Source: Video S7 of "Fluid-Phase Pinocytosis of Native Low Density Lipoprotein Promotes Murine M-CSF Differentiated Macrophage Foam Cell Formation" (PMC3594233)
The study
The authors grow macrophages from mouse bone marrow with the growth factor M-CSF and ask how they take up native low-density lipoprotein (LDL), using inhibitors and mutant mice. One route examined is macropinocytosis, in which membrane ruffles fuse with the plasma membrane to enclose fluid in large vacuoles (macropinosomes).

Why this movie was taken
It belongs to a set of four comparing drug vehicle, two PI3K inhibitors and the actin polymerization inhibitor cytochalasin D; this is the cytochalasin D movie (4 µg/ml). Wild-type C57BL/6 macrophages, differentiated for about a week, were pretreated for 30 min with the drug without serum or M-CSF, then given fresh serum-free medium with M-CSF (50 ng/ml) plus drug and filmed during this treatment. Single panel, phase contrast, 20X objective, no fluorescent marker, 37°C. One image every 10 s for 30 min (about 180 distinct images; frames are repeated in the file). No clock or scale bar in the frames.

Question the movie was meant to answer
What do macropinocytosis and the cells' vacuoles look like over 30 min with M-CSF in the presence of cytochalasin D?

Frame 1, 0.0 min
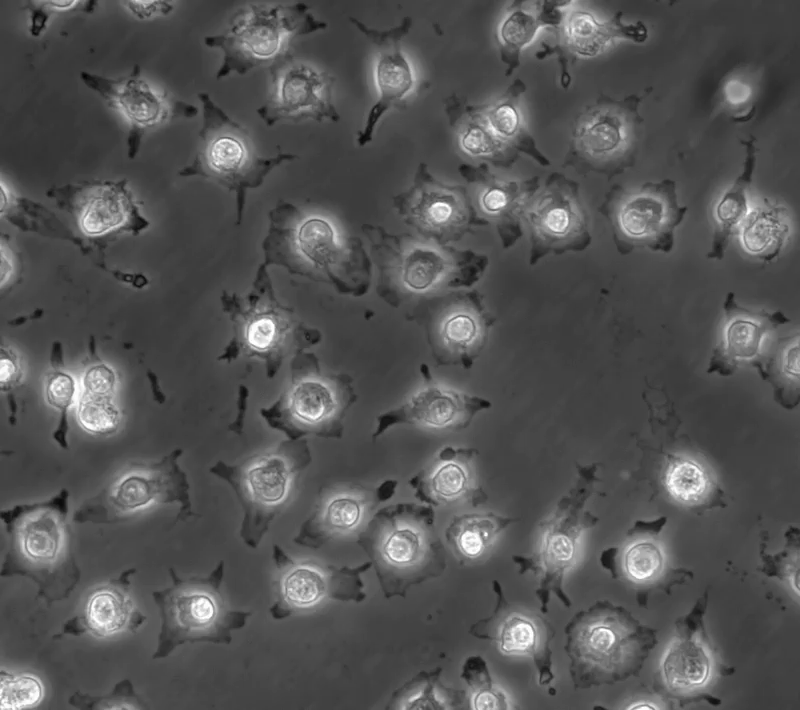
These are macrophages grown from mouse bone marrow, cells that patrol by spreading thin, actin-filled lamellae and drinking the surrounding fluid. In untreated macrophages, M-CSF binding its receptor (CSF1R) activates PI3K and Rac. Branched actin then pushes up membrane ruffles that fold back and fuse, sealing fluid, and any LDL in it, into phase-lucent macropinosomes that move inward, shrink and merge with lysosomes. Cytochalasin D caps the barbed ends of actin filaments, so the movie asks whether vacuoles can still form when M-CSF is signalling but actin cannot polymerize normally.

After 30 minutes in the drug, the cells already look like macrophages with a failing actin cortex. Many have drawn their cytoplasm into a thick, rounded, bright central body around the nucleus, leaving thin, phase-dark sheets and tapering arms with ragged edges still stuck to the substrate. Dark strips with no visible link to a cell are probably adherent remnants left behind by retraction. No broad ruffling margins stand out, and few cells hold obvious large, clear vacuoles; small ring-like profiles sit in some arm tips, possibly vacuoles or folded membrane. One still image cannot show whether ruffling has stopped, so motion at the margins and the appearance of new vacuoles are the test.

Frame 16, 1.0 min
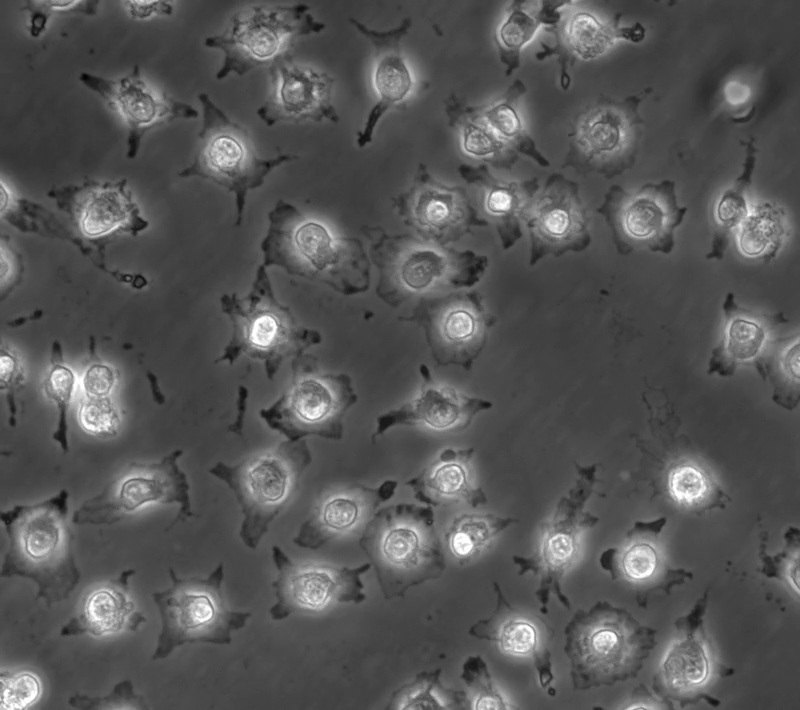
Over this first minute the macrophages' edges hardly move while their central bodies keep shifting and changing shape. Arms, ragged sheets and the detached strips keep almost the same outlines. In the small cell beside the broad, square-edged one, the bright, thick body slides steadily to one side, but the thin sheet around it stays put. Elsewhere, rounded bodies brighten, dim or change contour, which probably means that cytoplasm is heaping up or flattening.

This pattern fits a cell whose barbed ends are capped: the margin cannot push out, although its adhesions still hold. Myosin II probably still pulls on the remaining, fragmented actin, dragging the nucleus and cytoplasm about inside a fixed footprint. Pressure-driven bulging through a weakened cortex could contribute.

No ruffle visibly rises and folds back, and no new large phase-lucent vacuole appears. That is consistent with a block in macropinosome formation despite M-CSF, but a minute is too short to settle it.

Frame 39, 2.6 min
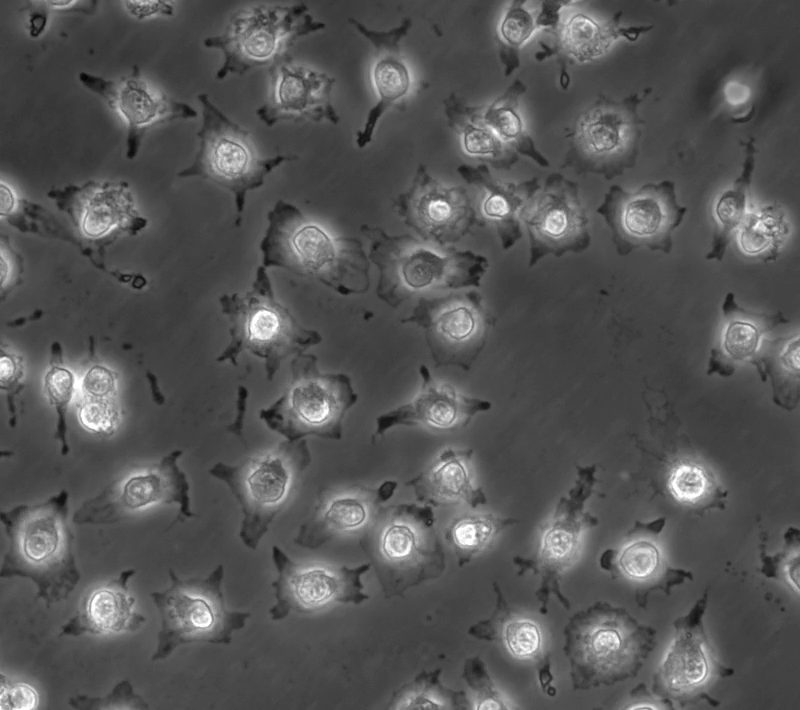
The macrophages' cell bodies keep churning inside nearly fixed footprints, now as redistributions that go different ways in neighbouring cells. In the small cell beside the square-edged one, the compact bright mass creeps toward the tapered arm and broadens across granular cytoplasm. Another cell's body brightens on one side, then partly evens out, suggesting that cytoplasm thickens locally and relaxes rather than the whole cell steadily rounding up.

The square-edged cell's body becomes more compact and brighter, and its striped margin begins to give way: from about 1.7 min the dark stripes merge and draw together toward one corner, leaving paler sheet behind them. Actomyosin in the remaining cortex probably contracts unevenly, gathering membrane and cytoplasm where adhesions still hold. Nuclear shifts and focus could add to the brightness changes in the bodies.

Other edges also rearrange: near the top of the field, a knobbed arm tip draws out into a narrow spike with a ring still at its base, and a dark knob on another cell shrinks. These look more like folded membrane being reshaped than broad lamellar protrusion. No ruffle clearly closes into a new large vacuole, so M-CSF still produces no visible macropinocytic response.

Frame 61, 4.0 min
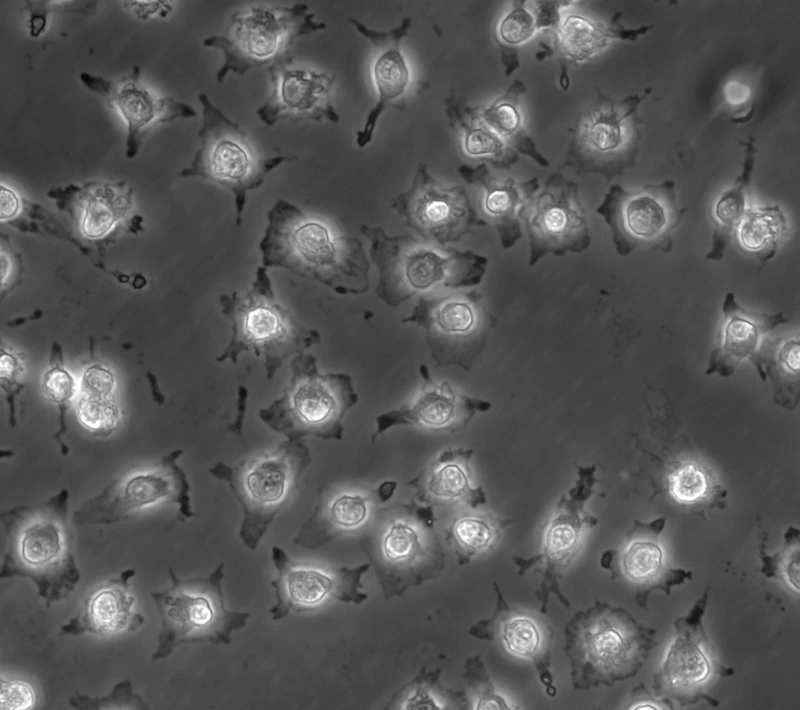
The macrophages' cortex is still contracting and relaxing locally, without rebuilding a leading edge. The clearest margin change is in the broad, square-edged cell: its dark stripes finish drawing together by about 3.4 min into one compact knob at a corner, beside a tiny ring, and a pale, smooth edge is left where they were. This is an inward folding of existing membrane, the opposite of a ruffle pushing out. Beside it, the small cell's compact bright body broadens and dims as its heaped cytoplasm flattens. The nearby cell with a knob at its arm tip goes from oval to rounder while the knob stays anchored and opens into a ring. These unsynchronised changes fit patchy actomyosin tension better than steady collapse or cell death.

Several thin arms also remodel their ends. One ring-like tip near the top of the field collapses into a dark spike, and a looped tip at the bottom becomes two small beads. With little actin inside to hold their shape, membrane tension probably makes these tubes bead or fold. The rings stay at the tips rather than travelling inward, which weakens the idea that they are macropinosomes. A pale, rounded lobe between two arms of the central spindly cell grows into a short finger by 4.0 min and could be a bleb. No ruffle closes into a new large vacuole.

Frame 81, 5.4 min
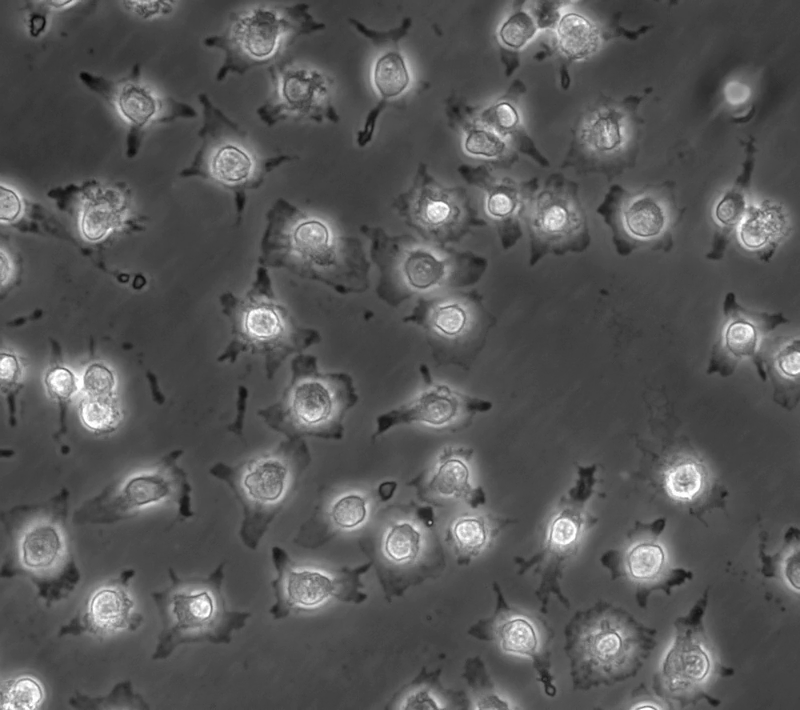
The macrophages' bodies keep contracting and relaxing within anchored footprints. In the slender cell with ragged arms at both ends, the granular body steadily draws together into a compact, brighter mass, while its arms barely move. In the large cell with a long, square-ended sheet near the upper centre, the oval body also rounds up toward one side, leaving granular cytoplasm behind. Elsewhere, a rounded body becomes teardrop-shaped. Residual actomyosin is probably gathering cytoplasm around the nucleus, with adhesions resisting full retraction.

The pale lobe on the central spindly cell shortens from a finger into a small, round, pale profile with a dark rim, but it never disappears. Blebs in other cells can retract within about a minute (PMC4632591); a lobe that shrinks this slowly could be a bleb without enough new cortical actin to pull it back, although a membrane fold or small vacuole is possible. A ring-like arm tip near the top narrows to a dark spike, and the beads at the bottom arm tip rearrange again; neither structure moves into its cell. With no clear ruffle closure or new large phase-lucent vacuole, contraction persists while macropinocytosis still shows no sign of starting.

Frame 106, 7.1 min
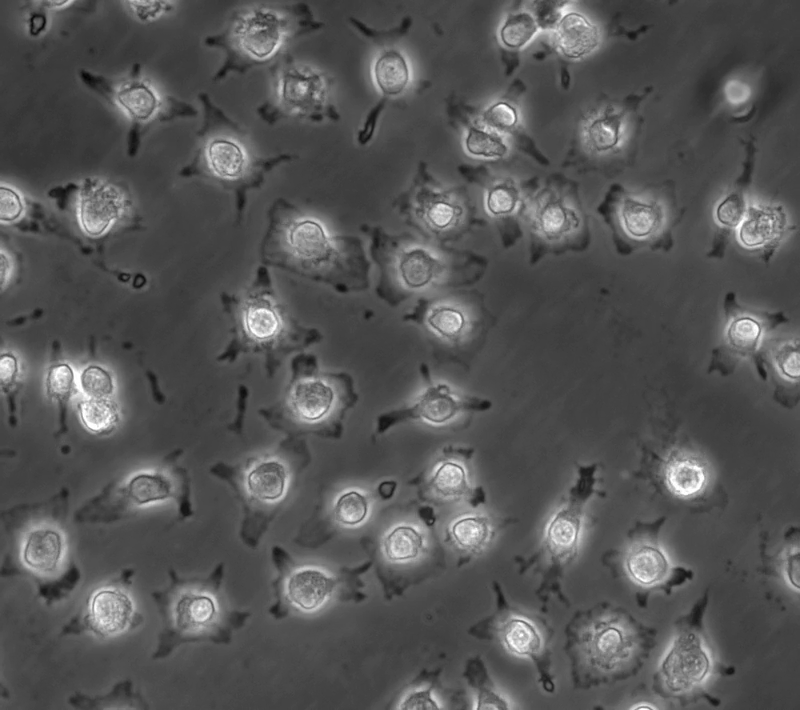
The macrophages' central bodies relax again without extending a leading edge, confirming that the gathering of cytoplasm is reversible. The slender cell with ragged arms at both ends steadily loses its compact, bright profile and becomes granular and flatter, while its arms stay planted. Several neighbouring bodies go from angular or lobed to smoother ovals. Uneven cortical tension probably eases there, letting pressure round the surface.

Arms and thin sheets still remodel in place. In the rounded cell just beyond the slender one, one dark lobe pales while another arm becomes more compact, perhaps as cytoplasm shifts between them. On the bright cell with the frayed margin, ragged strands on the far side fill into a smooth, thin sheet within much the same outline. The beads at the bottom arm tip become one loop again, as expected of a membrane tube with little internal support.

The round, pale profile on the central spindly cell persists throughout at the same margin, with a dark rim, so it is a lasting bleb, fold or vacuole rather than a brief bulge. A rounded, bright cell at the lower corner leaves the field within about half a minute around 6.3 min, probably because it was weakly attached. I see no ruffle closure or clear new large vacuole.

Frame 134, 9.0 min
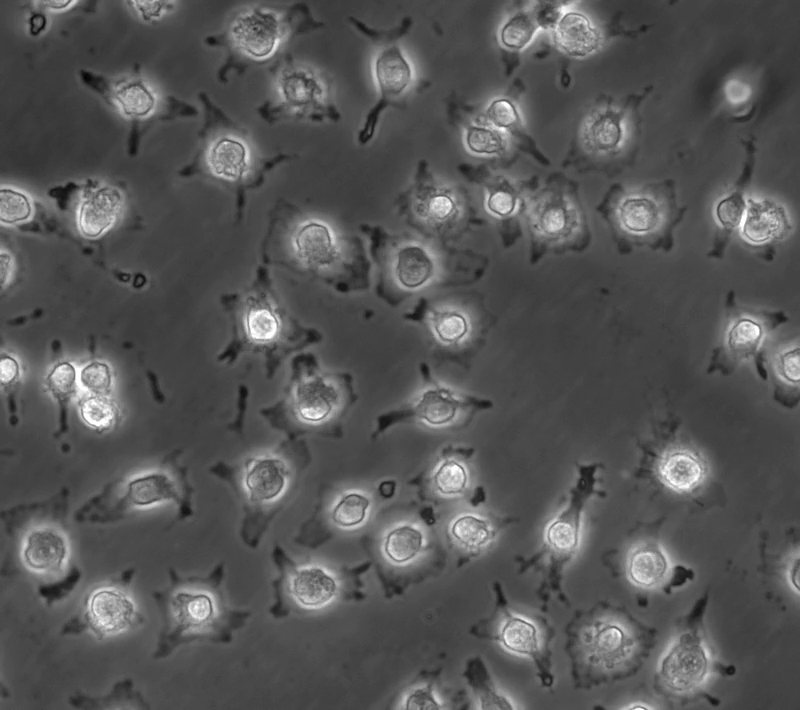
The macrophages keep redistributing cytoplasm within anchored footprints, and contraction and relaxation still run out of step between neighbours. In the cell just above the central spindly one, the pointed body becomes rounder. The star-shaped cell just left of centre instead loses its even, round outline as granular cytoplasm collects on one side and a bright, thick rim remains on the other. Uneven actomyosin tension probably still drives this, with pressure moving cytoplasm toward slacker cortex.

One body does travel. At the left edge, a smooth, rounded body advances by about a quarter of its own diameter along a dark, mottled arm that lies ahead of it. No new lamella forms in front, so it is moving along membrane already spread.

Thin arms are also rounding up: the looped tip at the bottom closes into a compact bead, and an arm of the cell at the upper left thins into a hook. Membrane tension probably reshapes these poorly supported extensions.

The central spindly cell's pale profile shrinks and comes to lie closer to the nucleus; a slowly retracting bleb or a small vacuole would both fit, and no ruffle was seen to make it. Small round profiles are clearer around the nucleus of the broad, ragged-edged cell near the bottom. They could be vesicles, but flattening or focus could reveal existing ones, so they are not evidence of new macropinocytosis.

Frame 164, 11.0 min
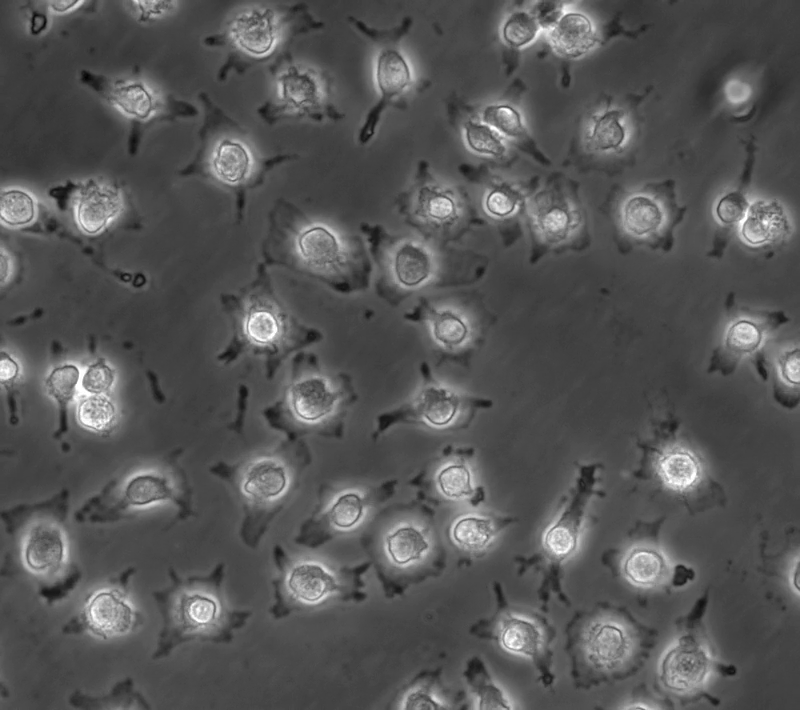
Some macrophage extensions now refill and flatten instead of only beading. Beside an oval-bodied cell low in the centre, a ring-like knob that looked separate closes over the first minute, then lengthens and spreads into an arm continuous with the cell. Next to it, the compact dark knob at the corner of the broad, square-edged cell loosens from about 9.4 min, breaks up and fades as that cell's thin margin becomes rounder and more complete. Cytoplasm probably flows back along thin tethers into folded membrane as body tension eases; some residual actin assembly could help.

So some structures that look detached are still tethered. The ring opens into an arm and does not travel inward, so it did not behave like a macropinosome.

The central spindly cell's pale profile stays visible but keeps shrinking, and it now sits within dark granular cytoplasm beside the nucleus. It has lasted many minutes, so it is either a bleb being drawn slowly back into the body or a small vacuole; it arose from a bulging lobe rather than a curling ruffle. The round profiles in the broad, ragged-edged cell become less distinct. No ruffle visibly closes into a new large vacuole.

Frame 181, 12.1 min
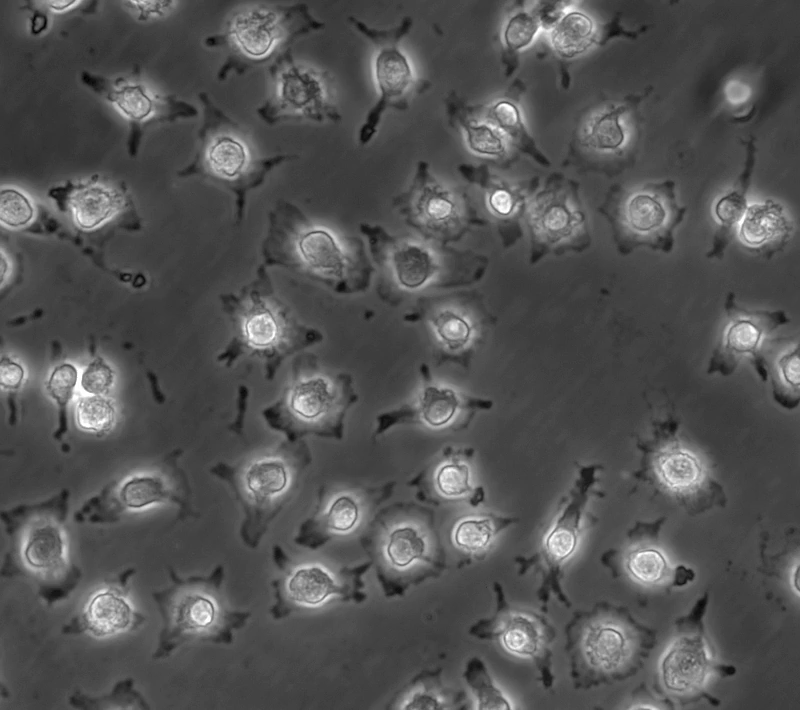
The macrophages' residual cortex keeps pulling some bodies together while neighbours slacken, with their adherent footprints largely unchanged. Near the left edge, a granular cell's rounded body becomes angular and draws out toward its thin sheet, while its dark arm stays anchored. The four-armed cell above and beside it instead goes from a lumpy oval to a smoother, rounder body. The bright cell with the frayed margin on the right broadens and dims, as if its cytoplasm is flattening. Local differences in actomyosin tension probably drive these opposite changes.

In the right-hand cell of the upper-central cluster, a pale, round lobe about a third as wide as the nucleus becomes distinct beside it, with a dark cap on its outer side. It bulges out from the body with no dark curling ruffle around it, so a bleb through weakened cortex is the likeliest reading, though a vacuole is possible.

In the ragged cell with a compact, bright body at left-centre, a small ring gradually becomes distinct inside one arm tip and persists. It could be a small vacuole, but membrane folding or swelling in a poorly supported tip is as likely: no ruffle closes to make it and it does not move inward. Macropinocytosis still appears blocked.

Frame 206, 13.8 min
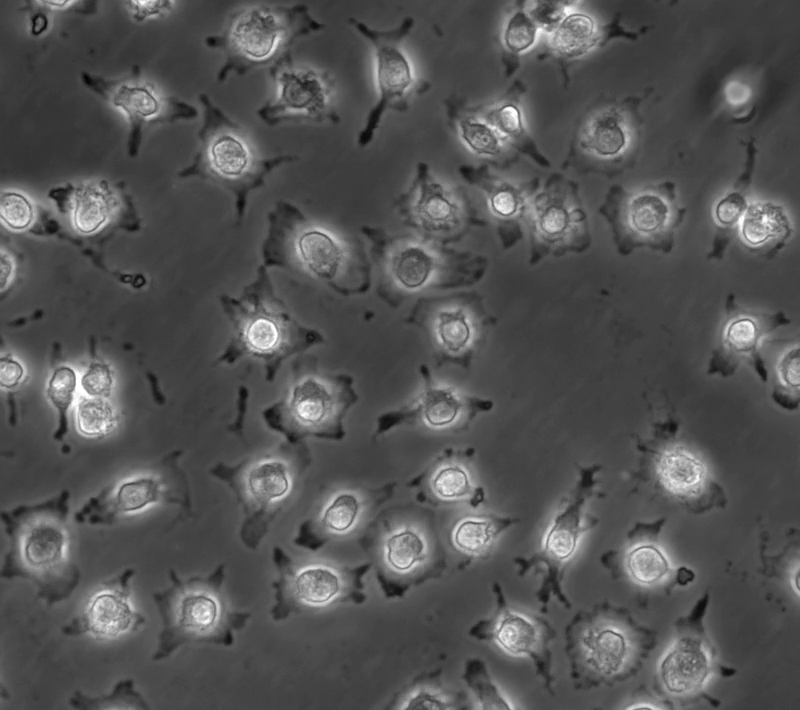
Many macrophages are relaxing over this interval: heaped cytoplasm settles and broadens while the adherent footprint stays put. The cell just above the central spindly one and the star-shaped cell low on the left both lose their compact, very bright centres and show larger, dimmer bodies. Below the centre, the broad, square-edged cell, whose outline is now round, smooths its angular body to an oval and then rounds up, and its right-hand neighbour's body stretches toward its pointed arm. The ragged left-centre cell instead gathers into a brighter, rounder mass, so a field-wide focus change or synchronous response is unlikely. Unequal cortical tension, with pressure moving cytoplasm into slacker regions, remains the probable cause.

Just above the broad, round cell, a small neighbour's dark knob opens into a loop within about a minute and stays at the margin. This is probably a folded or swollen membrane tip. The ring in the ragged cell's arm tip also persists without moving inward. In the upper-central cluster, the round lobe bulges farther out from its cell body, which is outward growth like a bleb's and not the inward movement of a macropinosome. No ruffle closes into a new large vacuole, so M-CSF still elicits no visible macropinocytosis.

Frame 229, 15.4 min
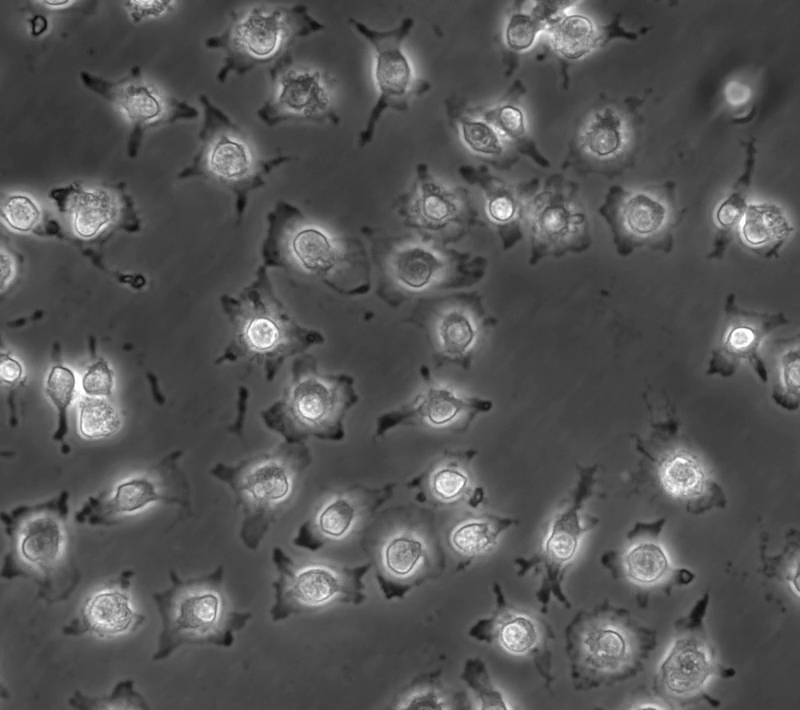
The macrophages' contractile balance tips back toward gathering in several cells, though their neighbours still relax. In the large cell with the square-ended sheet, the long body shortens and rounds, leaving granular cytoplasm behind and a thinner sheet toward its far edge. On the right, a star-shaped cell's body shrinks to a small, very bright centre, and the small cell with the looped knob becomes compact and angular, while its knob stays put. The star-shaped cell low on the left keeps broadening. Residual actomyosin probably still pulls cytoplasm inward against fixed adhesions, without the barbed-end growth needed to rebuild a margin.

The lobed loop beside a rounded cell at lower right shrinks into a denser knob at its base, more like folded membrane collapsing than a macropinosome travelling inward. The round lobe in the upper-central cluster lengthens into a short finger and a smaller one appears beside it, as expected if pressure keeps pushing membrane out where the cortex is weak. Pale, rounded patches also emerge beside the nucleus of a left-centre cell with a long lower lobe. They could be vacuoles, but its body is being reshaped, and no ruffle closes to form them. Macropinocytosis still appears blocked halfway through.

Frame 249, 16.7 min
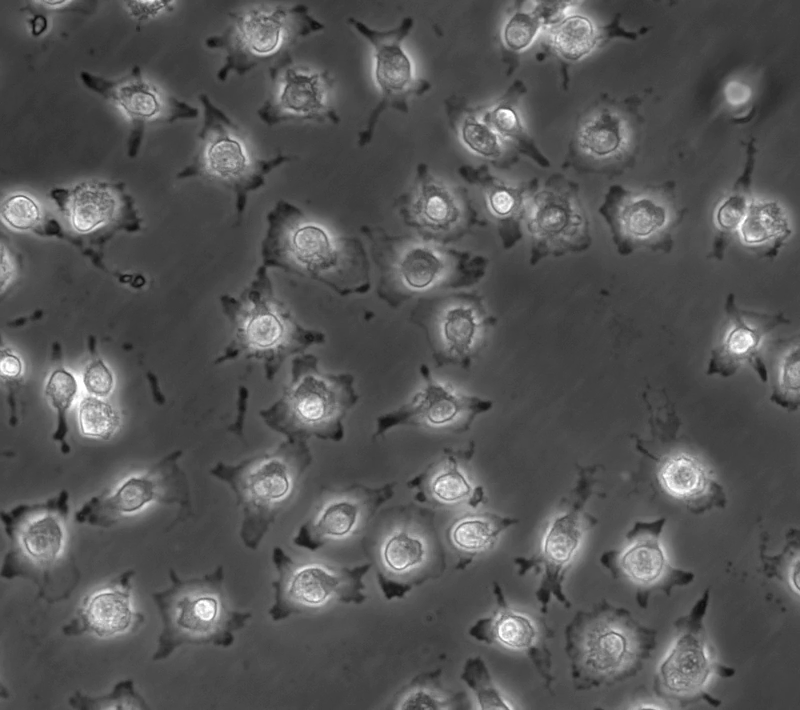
The macrophages' contractile balance swaps again, in different directions in different cells. The ragged left-centre cell loses its bright, compact centre and flattens. The star-shaped cell on the right stays small and very bright almost throughout, and only begins to spread in the last half minute. The star-shaped cell low on the left, which had been broadening, draws into a small bright mass instead. Because each cell reverses on its own schedule, local actomyosin tension is a likelier cause than a progressive drug effect or a focus change.

At lower right, the ring-like knob first darkens and closes, then fills out within about a minute into a tapered arm continuous with its cell. The small cell's looped knob likewise collapses into a stubby dark arm. Both behave like folded membrane refilling with cytoplasm, not like macropinosomes, which would travel inward.

The finger-like lobe in the upper-central cluster shortens to a round profile but does not disappear. The pale patches in the long-lobed cell blur into its reshaping body, weakening the vacuole reading. No ruffle closes, so macropinocytosis still appears blocked.

